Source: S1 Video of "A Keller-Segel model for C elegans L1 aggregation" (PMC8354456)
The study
The authors build a mathematical model of the collective behaviour of starved first-stage larvae (L1s) of the nematode C. elegans, in which worms move on a surface and respond to diffusible chemical signals, and compare simulations with recordings of real animals.

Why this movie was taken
It is the experimental recording with which the simulations are compared. About 500 000 starved L1s were pipetted onto the center of a petri plate (6 cm in the usual experiments) at time 0. The full-resolution file name (N2_5e5_washed) suggests the standard laboratory strain N2, washed. Some non-living debris from egg preparation is transferred to the center with the worms. No fluorescent marker is mentioned; this is a single grey-scale view of the agar surface. An L1 is about 15 µm wide and 240 µm long. One frame per minute for 720 min, played at 7 frames per second; this copy is downsampled. No clock or scale bar is visible; the image height is probably about 1.9 cm, but this is unsure.

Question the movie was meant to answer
How does the distribution of starved L1s on the plate change over time, and does it settle into a stable arrangement?

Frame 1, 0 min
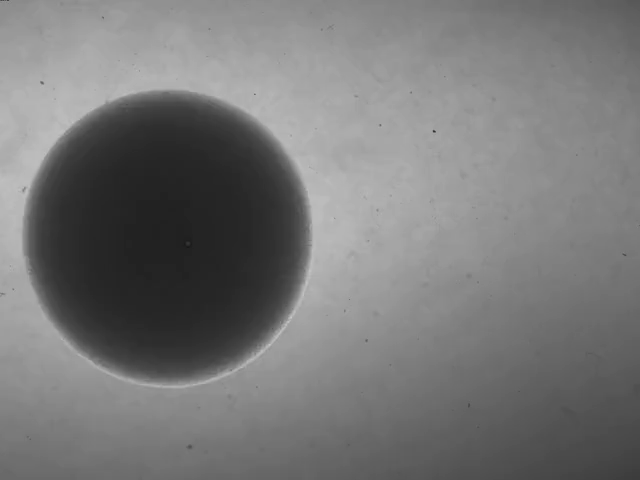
The system is a crowd of about half a million starved first-stage C. elegans larvae. Without food, L1s are known to stay in developmental arrest, living on maternal reserves, yet they keep crawling. How long these were starved is not stated, but it matters: in earlier work, L1s within a day of hatching only dispersed, whereas those starved for two days or more also gathered (PMC4445038). Each moves by undulating its body, gripped to the agar by a thin water film, and its head sensory neurons detect dissolved chemicals and gases. By reversing and turning more often when conditions worsen, a worm can drift along a gradient. Because the worms themselves may release or consume such chemicals, each could alter its neighbours' movement. The experiment asks whether this feedback lets the crowd simply disperse or organises it into a lasting pattern.

At this moment the larvae are still confined to the drop they were pipetted in. It forms a smooth, sharply bounded disc, probably just over 1 cm wide, so dense with worms and debris that it blocks the light. At that size, the worms' combined footprint would be roughly 17 times the disc's area, so they must be suspended in depth, swimming rather than crawling. Surface tension, not behaviour, probably sets this round outline. The surrounding agar shows only scattered specks and no outward stream of larvae, so dispersal has not visibly begun.

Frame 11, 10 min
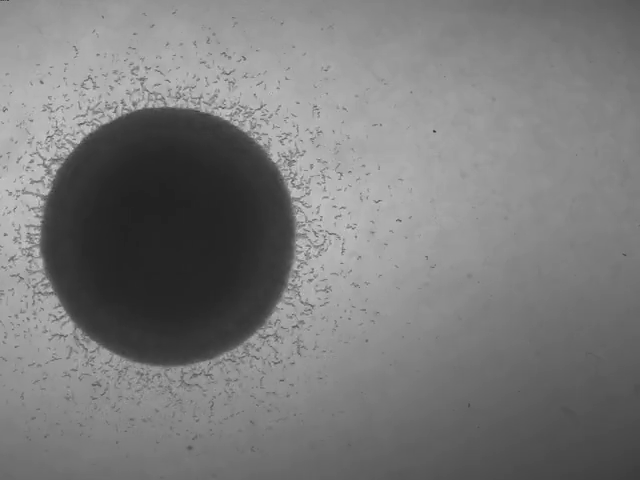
The larvae have begun escaping the drop and crawling on the agar, but only after the drop shrank. Its disc loses about a fifth of its area, mostly between 2 and 7 min and largely before many worms are out, so water soaking into the agar and evaporating is the likelier cause than departing animals. This supports surface tension as the initial barrier: as liquid drains, larvae at the rim probably touch agar and gain traction.

The first bodies poke from the edge at about 3 min. By 7 min they form a sparse fringe, and by 10 min a halo on all sides, densest beside the drop, where many bodies point outward or touch in short chains. The farthest are about 5 mm out, implying at least 10–15 µm/s on the assumed scale.

Probably under 1% have left, so the drop stays opaque. Outward spread alone cannot separate repulsion from random crawling away from a dense source.

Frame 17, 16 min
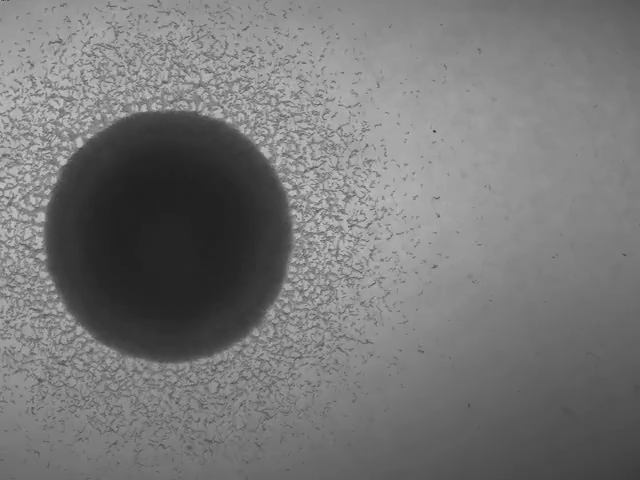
The larvae now leave the drop in large numbers, and those nearest it link into a network. Outflow is sustained rather than a single burst: the escaped crowd grows about fivefold between 10 and 16 min at a nearly steady rate, while the leading larvae reach about 8 mm or more beyond the rim on the assumed scale. Roughly 2% of the population is out, so the core stays opaque. The drop loses only about 5% more of its area, but its rim turns paler and rougher, probably as thinning liquid frees larvae to crawl.

By 14–15 min, bodies beside the drop join into thicker strands around clear gaps one or two body lengths wide, with some strands touching the rim. Farther out, larvae remain mostly separate. Dense C. elegans elsewhere form similar networks when collisions align them and surface tension in their water films holds them together (PMC6379388). That mechanism is likely here, although pairs of starved L1s meeting on a plate showed no visible interaction in earlier work (PMC4445038), so it may need high density. Chemical attraction is possible too. Density still falls steadily outward, so repulsion remains unproven.

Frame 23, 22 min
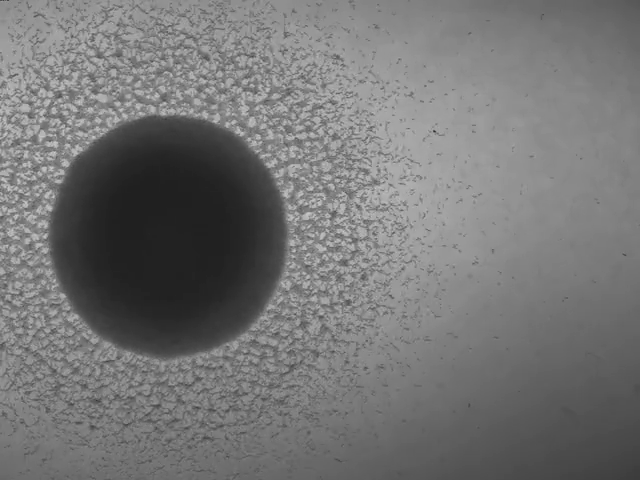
The escaped larvae now spread as a connected network rather than mainly as individuals. Strands reached only about 1–1.5 mm from the drop at 16 min; by 22 min they extend nearly 4 mm on the assumed scale, with the clearest change by 19 min. They have thickened, and many gaps have widened to about two body lengths. Continued outflow probably raises the collision rate, so crawling worms align and water films join them into bundles. The outward spread of strands as crowding increases supports this contact-driven mechanism, though it does not exclude a chemical attractant.

The edge of the dense crowd advances only 1–2 mm in 6 min, about 4 µm/s, below the earlier estimate for the fastest larvae. Turning, reversals and collisions probably slow net progress, while separate worms still lead.

The drop loses another 9% or so of its area, and larvae occupy the exposed agar. Drainage and departures probably both contribute, but the opaque core still holds most of the population.

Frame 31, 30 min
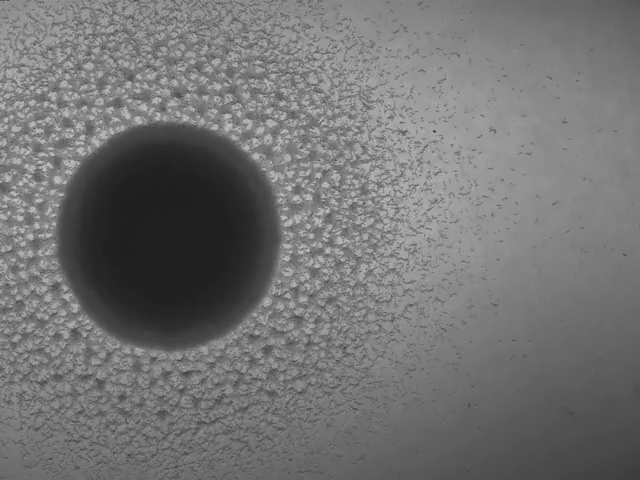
The larvae around the drop are beginning to gather into clumps, so the network is becoming a field of patches. At 22 min only a few strand junctions were thickened. By 26–27 min many have become compact dark knots, and by 30 min these are common out to about 3–4 mm from the drop, roughly 0.5 mm wide and 1 mm apart on the assumed scale. Thin strands and single worms still occupy the spaces between them, while the outer crowd remains strands and then separate larvae.

The clumps do not last. Their pattern is only about half preserved after 2 min and unrecognisable after about 6 min, so larvae leave clumps as readily as they join them. Starved L1s in earlier work likewise showed density fluctuations that quickly appeared and disappeared during the first hour (PMC4445038). Capillary forces or collisions could draw strands into such brief knots. A secreted attractant may contribute, but if so it is not yet strong enough to hold worms in place.

Dispersal continues alongside clumping: the crowd edge advances about 2 mm, near the earlier 4 µm/s, and the drop loses about another 11% of its area.

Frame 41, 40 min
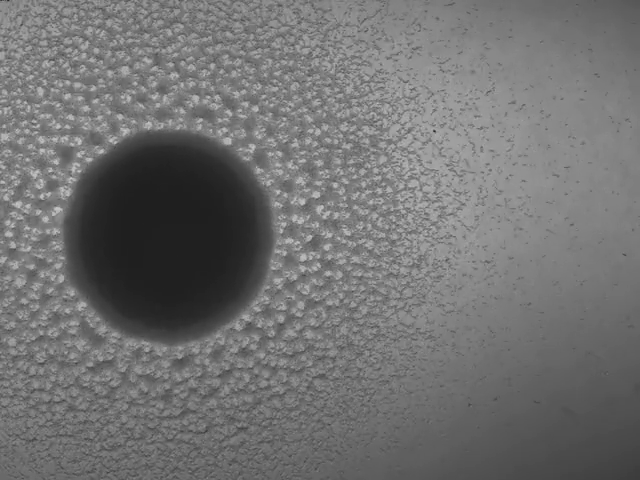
The larvae outside the drop are packing into a more continuous layer, so the patches no longer stand out as separate clumps. At 30 min many compact knots were joined by thin strands. By 38–40 min the spaces between them have filled, leaving a grey sheet perforated by small, enclosed gaps. A few broad, diffuse dark patches persist beside the drop, where knots may have merged. Continued outflow into already occupied ground probably drives this filling.

The gaps look brighter than bare agar, probably because the water surface around the worms curves and refracts light. That would fit a shared water film, keeping capillary cohesion a strong candidate alongside chemical attraction.

Farther out, larvae still form loose strands and then single worms. The crowd edge advances only about 1–1.5 mm, roughly 2–3 µm/s, slower than before. The drop again loses about 11% of its area, now over 10 min rather than 8, and stays opaque. Nothing has settled: the early clumps look transitional rather than a stable arrangement.

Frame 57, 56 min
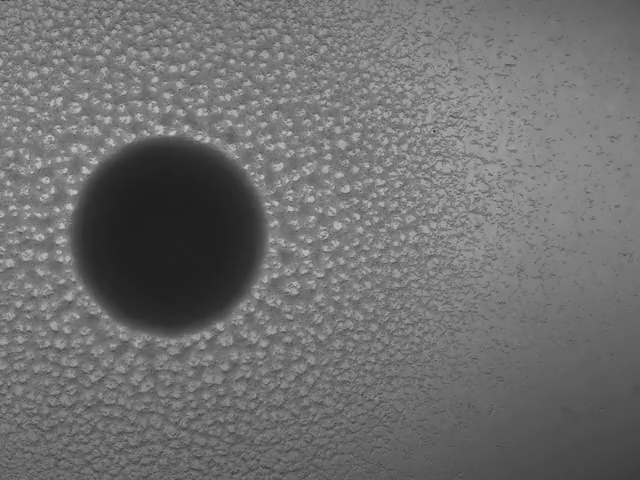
The larvae are spreading into a more even, perforated sheet, and the temporary thick clumps beside the drop are dispersing. The dark patches still seen at 40–43 min fade by about 51 min and are almost gone by 56 min. The gaps around the drop become more separate, with broader bands of packed worms between them. Larvae probably leave crowded patches while new arrivals fill thinner ground. As at 30 min, where worms crowd together changes within minutes, so clumps are not yet reinforcing themselves. Crowding-driven dispersal, or repulsion, may also limit them. The surviving gaps suggest that cohesion, probably capillary, still keeps worms bundled, but chemical signalling is not excluded.

The perforated sheet expands roughly 2.5–3 mm farther out, replacing loose strands, while the crowd edge advances only about 1.5 mm on the assumed scale, nearer 1.5–2 µm/s. More separate larvae now occupy the agar ahead. The drop loses about 12–14% of its area in 16 min, slightly slower than before, and remains opaque, so the arrangement is still being supplied and has not settled.

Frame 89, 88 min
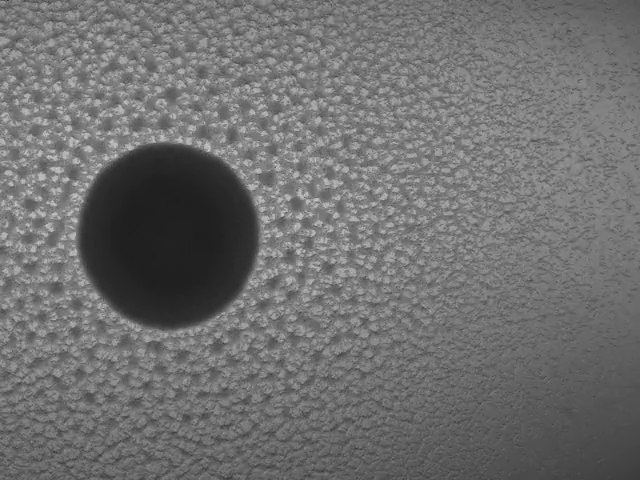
The larvae near the drop are clumping again: the sheet with holes is turning into dense knots separated by lighter, more thinly occupied ground. Dark patches are faint at 67–72 min, clearer by 77–83 min, and by 88 min form many compact knots on all sides, about 0.5 mm wide and 1–1.5 mm apart on the assumed scale, out to 3–4 mm from the drop. As they darken, the bright gaps spread and join around them.

These clumps differ from the earlier ones because they begin to last. Up to about 60 min the pattern kept no trace of itself after 10 min; by 88 min part of it survives that long, and it is still gaining contrast. That is what self-reinforcement should look like: larvae held where others have already gathered, perhaps by a secreted chemical. Longer-range repulsion could set the regular spacing, though a thinning water film drawing bundles together remains possible.

Meanwhile the perforated sheet and the crowd edge each advance roughly 3–5 mm, about 2 µm/s, so dispersal continues alongside clumping. The drop loses another 10–14% or so of its area, but over 32 min, half the earlier rate, so draining and outflow may be slowing. Its opaque core still holds many worms, and nothing has settled.

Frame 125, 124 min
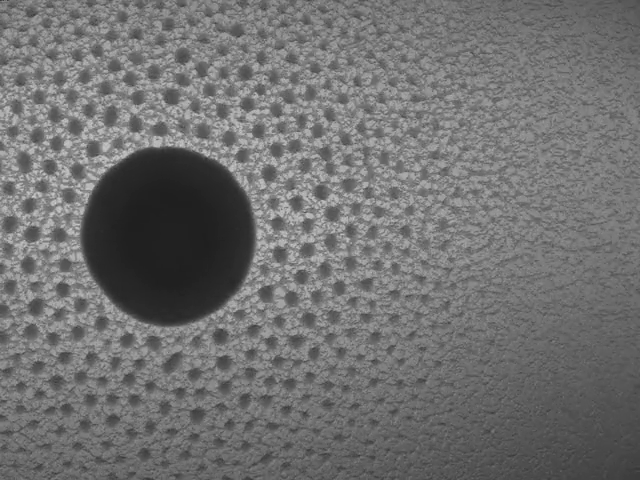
The larvae are consolidating into a field of discrete aggregates, and these now hold their places. Around the drop, the soft patches of 88 min sharpen by 94–106 min into dark, rounded knots about 0.6 mm wide and 1–1.2 mm apart on the assumed scale. Several stay at nearly the same spot throughout, unlike the clumps of 30 min, which dissolved. Thin strands of worms still link them, so larvae probably move between them.

Clumping spreads outward to nearly 7 mm from the drop, about 1.5 µm/s, with younger, smaller knots outermost. This suggests that aggregation starts once local crowding passes a threshold. Persistence and regular spacing strengthen local attraction with longer-range repulsion, although drying films could also spread outward and draw worms together.

Beyond, short strands and separate larvae now fill the agar to the field's edge, so the front can no longer be tracked. The drop loses only about 8% of its area and stays opaque, its supply probably slowing.

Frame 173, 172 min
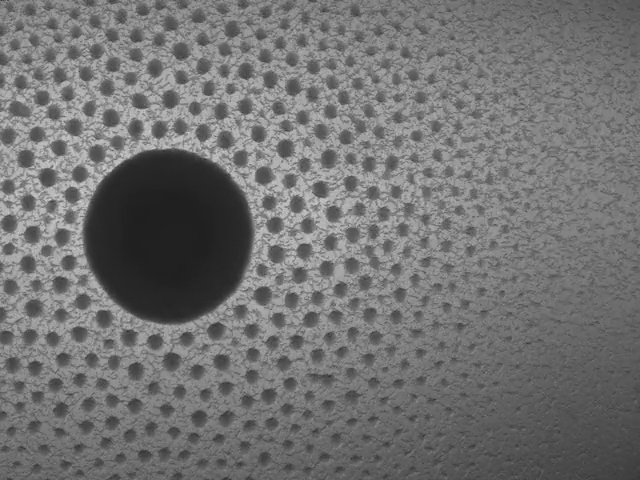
The larvae are settling into a more lasting field of aggregates, mainly by gathering worms from between them. Many knots around the drop keep nearly the same places throughout, while their outlines become rounder and sharper, typically about 0.6–0.7 mm wide on the assumed scale. The strands between them thin and more agar clears, so knots probably recruit passing larvae faster than they lose them.

The arrangement still adjusts. At least one new knot grows between established neighbours beside the drop by about 156 min, and a few elongated clumps appear briefly, probably neighbours fusing or a clump dissolving. Most knots stay separate, as expected from local attraction balanced by longer-range repulsion; film cohesion may help round them.

Clumping spreads another 3 mm or so, to nearly 10 mm from the drop, at roughly 1 µm/s, slower than before. The outermost knots remain small, consistent with a crowding threshold. The drop loses only about 5% of its area over 48 min, so its supply is probably dwindling, though it stays opaque.

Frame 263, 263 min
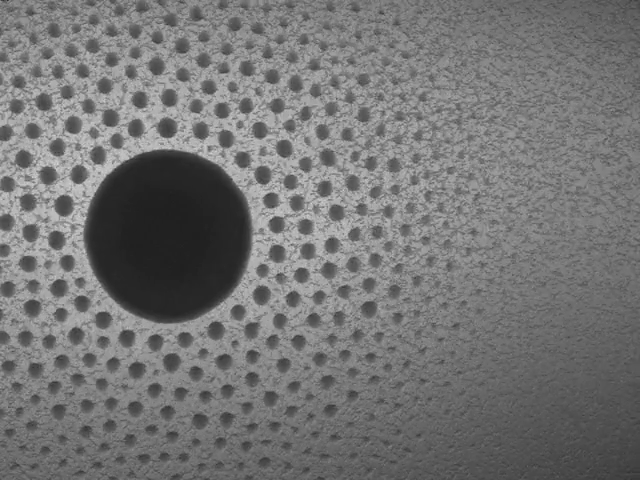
The field of aggregates is coarsening: larvae now gather into fewer, better separated knots, partly because close neighbours fuse. Just above the drop, two knots only about 0.8 mm apart on the assumed scale stay distinct to 233 min, form one elongated clump by 248 min and a single larger round knot by 263 min. Beside the drop another pair joins between 218 and 233 min, supporting the earlier suggestion that elongated clumps are fusing neighbours. Rapid rounding implies a cohesive, fluid-like crowd, whether held by chemical attraction or water film. Most knots farther apart barely shift, so longer-range repulsion may set a minimum stable spacing.

Clumping no longer spreads outward. Many of the smallest outer knots fade, and the edge of the pattern retreats roughly 1 mm. Larvae there probably disperse or join larger knots, leaving density below threshold. The drop loses only about 2% of its area, so supply is probably low. The pattern is long-lived but still slowly rearranging.

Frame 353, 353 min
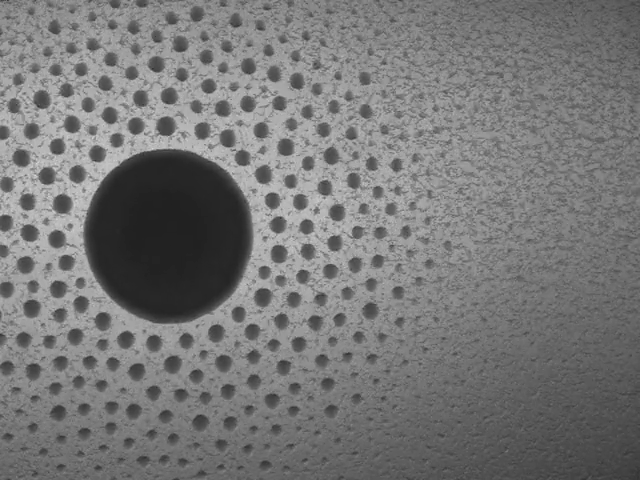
The larvae have nearly fixed the layout of their larger aggregates, and coarsening now proceeds mainly by small knots dissolving rather than by neighbours fusing. Almost every large knot around the drop can be followed throughout, most moving less than about 0.15 mm on the assumed scale, and I see no clear fusion among them. Small knots fade instead. The loss of outermost ones already under way at 263 min is fastest before about 293 min and nearly over by 323 min, taking the pattern's edge back another 1–1.5 mm; some tiny ones between large neighbours also go.

This resembles ripening in droplets. A small aggregate probably makes too weak an attractant signal, or too little film cohesion, to hold its worms. The large knots do not grow measurably, so the released larvae may mostly disperse rather than join them. The trend then begins to reverse far out: from about 323 to 353 min a scatter of faint, tiny clusters starts to hold its place in the sparse crowd, roughly twice as many as at 293 min. The strands between knots thin, but surviving ones suggest worms still travel there.

The drop no longer shrinks measurably, so draining has probably ended and any outflow is small. The inner pattern looks near-stable; its margin does not.

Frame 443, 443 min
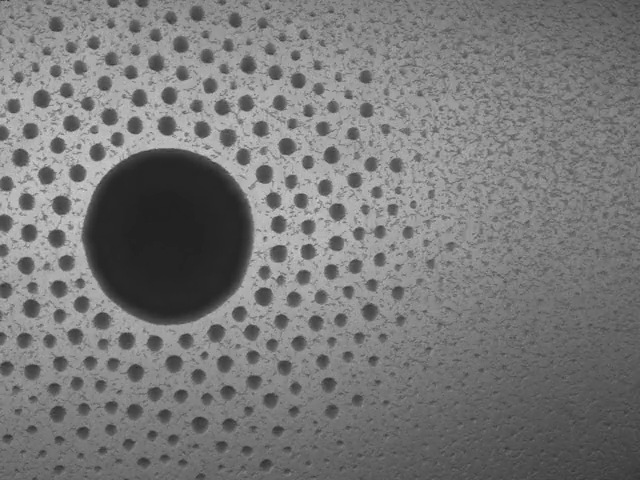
The larvae are now holding a nearly steady arrangement. Almost every aggregate keeps its place through these 90 min, drifting at most about 0.1 mm on the assumed scale, and none clearly fuse or change size. The short strands between them keep rearranging, so larvae are still crawling; each knot probably loses about as many worms as it gains.

Dissolution has slowed sharply. A few tiny knots between large neighbours vanish, one beside the drop by about 383 min, but small and large aggregates otherwise coexist and the pattern's edge barely retreats. My 353 min ripening comparison therefore now looks incomplete: ripening should continue, whereas near-arrest better fits attraction limited by longer-range repulsion, though larvae slowed by starvation or drying could also stall it.

Beyond the pattern, long strands break into shorter pieces with clearer agar between, and more of the faint outer clusters stay put for 20 min or longer. So sparse larvae are slowly regathering where the earlier outer knots had dissolved. The central mass has stopped shrinking and even widens slightly, by perhaps 1–2% in area, close to the measurement limit. With its clear surround, it may now behave like one giant aggregate, though debris left in the centre could make up part of it.

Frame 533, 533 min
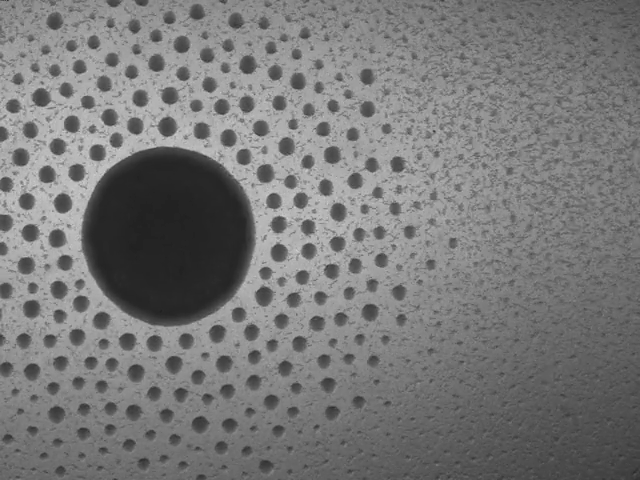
The larvae are maintaining a near-stable pattern while worms still move through it. Every larger aggregate can be followed for these 90 min, shifting at most about 0.1 mm on the assumed scale, with no fusions or new large knots. Even tiny knots between large neighbours mostly survive, further weakening simple ripening and favouring local attraction limited by longer-range repulsion. Strands keep rearranging, so the larvae have not frozen; arrested L1s elsewhere survive for more than two weeks (PMC3435313), making starvation an unlikely brake by 9 h. Drying could still hold knots in place.

Between the knots, strands become shorter and sparser, so aggregates are probably still capturing a few stragglers. The central mass keeps enlarging slowly, by about 1–3% in area. It may be gaining larvae, as expected of a giant aggregate, or simply relaxing outward. At the margin, a few isolated small knots sharpen while fainter neighbours fade, and farther out the small clusters go on increasing in number and contrast, so adjustment continues mainly where larvae are scarce.

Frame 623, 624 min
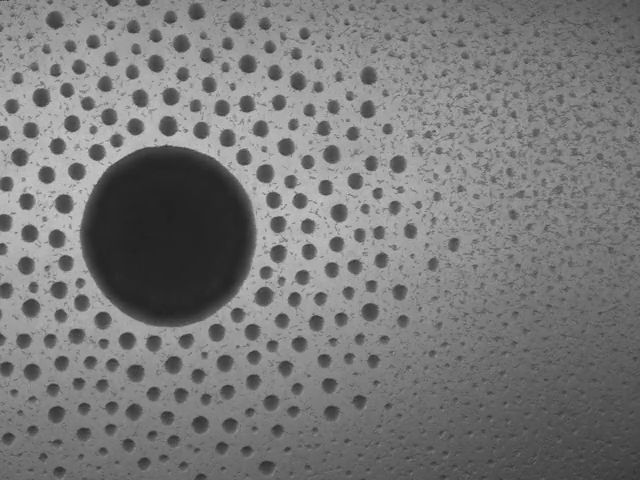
The larvae keep the inner layout almost unchanged, while those beyond it finish regathering into small knots. Around the central mass, every large aggregate can still be followed, shifting about 0.1 mm or less on the assumed scale, with no fusions. Fewer strands lie between them, so aggregates are probably still capturing stragglers.

Outside, the slow regathering under way since about 350 min becomes obvious. Loose strands contract into short, compact clusters with clearer agar between, most clearly between 533 and 593 min, after which their number hardly changes. A few isolated small knots just past the old edge darken and persist. This qualifies my 263 min idea that outer density had simply fallen below threshold: sparse larvae can aggregate too, only more slowly, because encounters are rarer or an attractant builds up gradually. Thinning water films could also draw strands together.

The central mass widens by another 2% or so in area, making its growth more convincing. Recruitment of nearby larvae would explain this, but relaxation outward remains possible. The core pattern is near-stable, and its surroundings are approaching the same condition.

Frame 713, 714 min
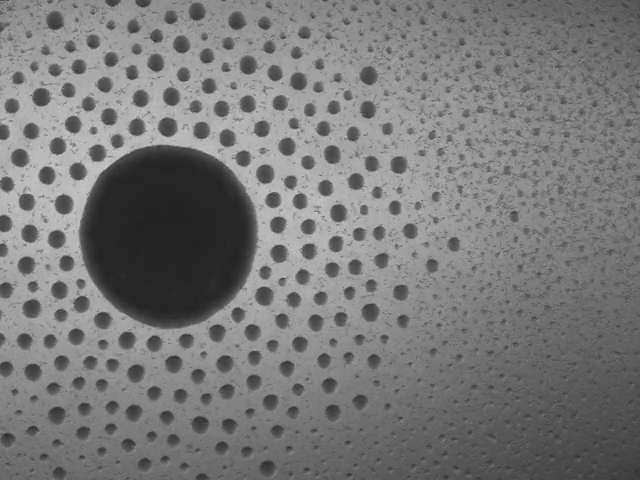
The larvae approach the end of the recording in a long-lived pattern, and the sparse crowd outside has now largely stopped changing too. Around the central mass every large knot can still be matched, shifting about 0.1 mm or less on the assumed scale, with no fusion or clear growth. Worms still fringe many knots and lie between them in changing positions, without becoming obviously fewer. This qualifies my suggestion of continuing straggler capture: exchange between knots may now be nearly balanced.

Farther out, the small knots, roughly 0.3 mm wide or less, keep about the same number, size and contrast throughout these 90 min, and most hold their places for at least half an hour. Their gathering has therefore levelled off, although single larvae still crawl among them. Only a few isolated knots at the old margin go on enlarging slightly.

The central mass widens another 2% or so in area, so recruitment or outward relaxation continues. Overall, nearly the whole visible pattern is close to steady by 12 h, apart from this slow widening. Fixed, separate knots alongside crawling worms fit local attraction with longer-range repulsion, though the movie cannot identify the signals or exclude film cohesion.

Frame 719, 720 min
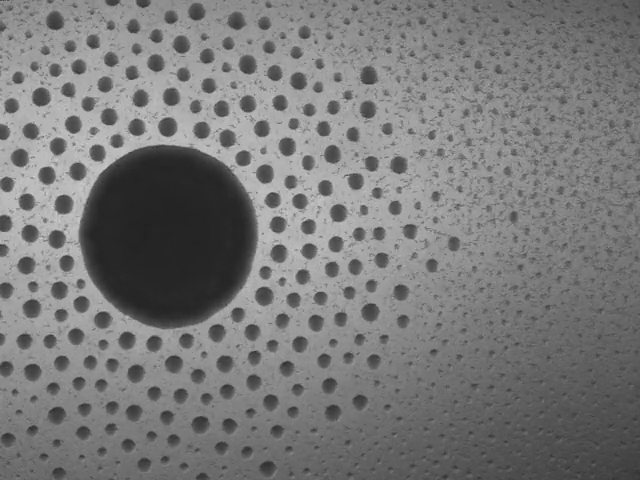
The larvae keep their pattern while still moving through it: over these 6 min, no aggregate visibly shifts, fuses, grows or dissolves, and the central mass stays the same. The small outer knots also hold, as they have for the past hour or more.

Single worms and short strands between the knots, however, change position within about 2 min. A thin strand beside two close neighbours at 716 min is gone by 718 min. By 720 min a faint, broken line, absent at 718 min, spans most of the gap of over 1 mm between two knots at the pattern's outer edge. It is probably several larvae in file, perhaps crossing from one knot to the other. At the crawling speed estimated early on, they could cover that distance in 2–3 min.

This supports balanced exchange: the core aggregates probably persist because arrivals match departures, not because their larvae have stopped. The recording ends with the whole visible pattern nearly steady, though too soon to show how long it would last.

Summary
Starved, arrested C. elegans L1s crawl continuously and probably sense chemicals that the crowd itself makes or depletes. Crowding thus becomes a cue that can draw neighbours together or drive them apart. Larvae began leaving their liquid drop at about 3 min, as it shrank, and spread outward while linking into strands. Clumps at 30 min lasted only minutes and gave way to a perforated sheet by 40–56 min. From about 70 min new clumps began to persist, by 124 min they were discrete aggregates that kept their places, and clumping reached nearly 10 mm from the drop by 172 min. Between about 220 and 320 min some close neighbours fused and many small outer aggregates dissolved. From about 353 min the larger aggregates barely moved, although larvae kept crawling between them. Sparse outer larvae slowly regathered into small knots from about 320–350 min, levelling off by about 600 min. Local attraction with longer-range repulsion explains the separate, spaced aggregates best, but no signal was seen, and cohesion by shared water films could contribute.

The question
Largely yes, within the view and 12 h. The distribution changes from one dense drop (0 min) to a spreading crowd with fleeting clumps (30 min), then to a field of aggregates around a dense central mass (124 min). Around that mass it settles: every large aggregate at 443 min can be matched at 720 min, with little change in place or size, while crawling larvae still move between them. This suggests balanced exchange. The outer larvae settle later, their small knots hardly changing after about 600 min; the central mass is still slowly widening. In the study's simulations, attractant alone lets clumps keep merging, whereas adding a repellent leaves many separate ones, as here. But the simulation started from a central crowd forms rings that break into spots only after many hours; these larvae form spots directly, within 2 h. Much of the plate lies out of view, 12 h cannot establish permanence, and the movie cannot identify the signals.

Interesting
1. Aggregation switched on late: clumps lost all resemblance within about 6 min at 30 min, yet most of the pattern survived 10 min by 124 min. Earlier work saw the same order, and found that aggregation needs at least two days' starvation and ethanol or acetate in the plate (PMC4445038). Signal build-up, slowing outflow or drying could set the delay. The sequence is clear; its cause is not. Vary worm number and humidity separately, and compare ethanol-free plates and sodh-1 mutants, which cannot use ethanol. Ciliary mutants che-2 and osm-6 showed no reproducible defect there, so the sensor is unknown.

2. Outer larvae clumped by about 200 min, dispersed by about 300, then regathered from 320–350 min, while small and large inner aggregates coexisted. Simple ripening explains neither the regathering nor the coexistence. Repulsion may stabilise spacing, or drying may pin knots. I am confident of the sequence, and moderately favour repulsion. Mix in fluorescent larvae to measure exchange, and displace or remove single aggregates to see whether the spacing recovers.

3. The central mass shrank until about 250–300 min, then regained roughly a tenth of its area by 720 min. After 443 min its nearest aggregates did not move outward with it. Larvae may be joining its rim, or the pile, which includes debris, may be flattening. I am fairly sure of the widening, unsure of recruitment. Add labelled larvae outside, image the pile's height, and use a debris-only control.

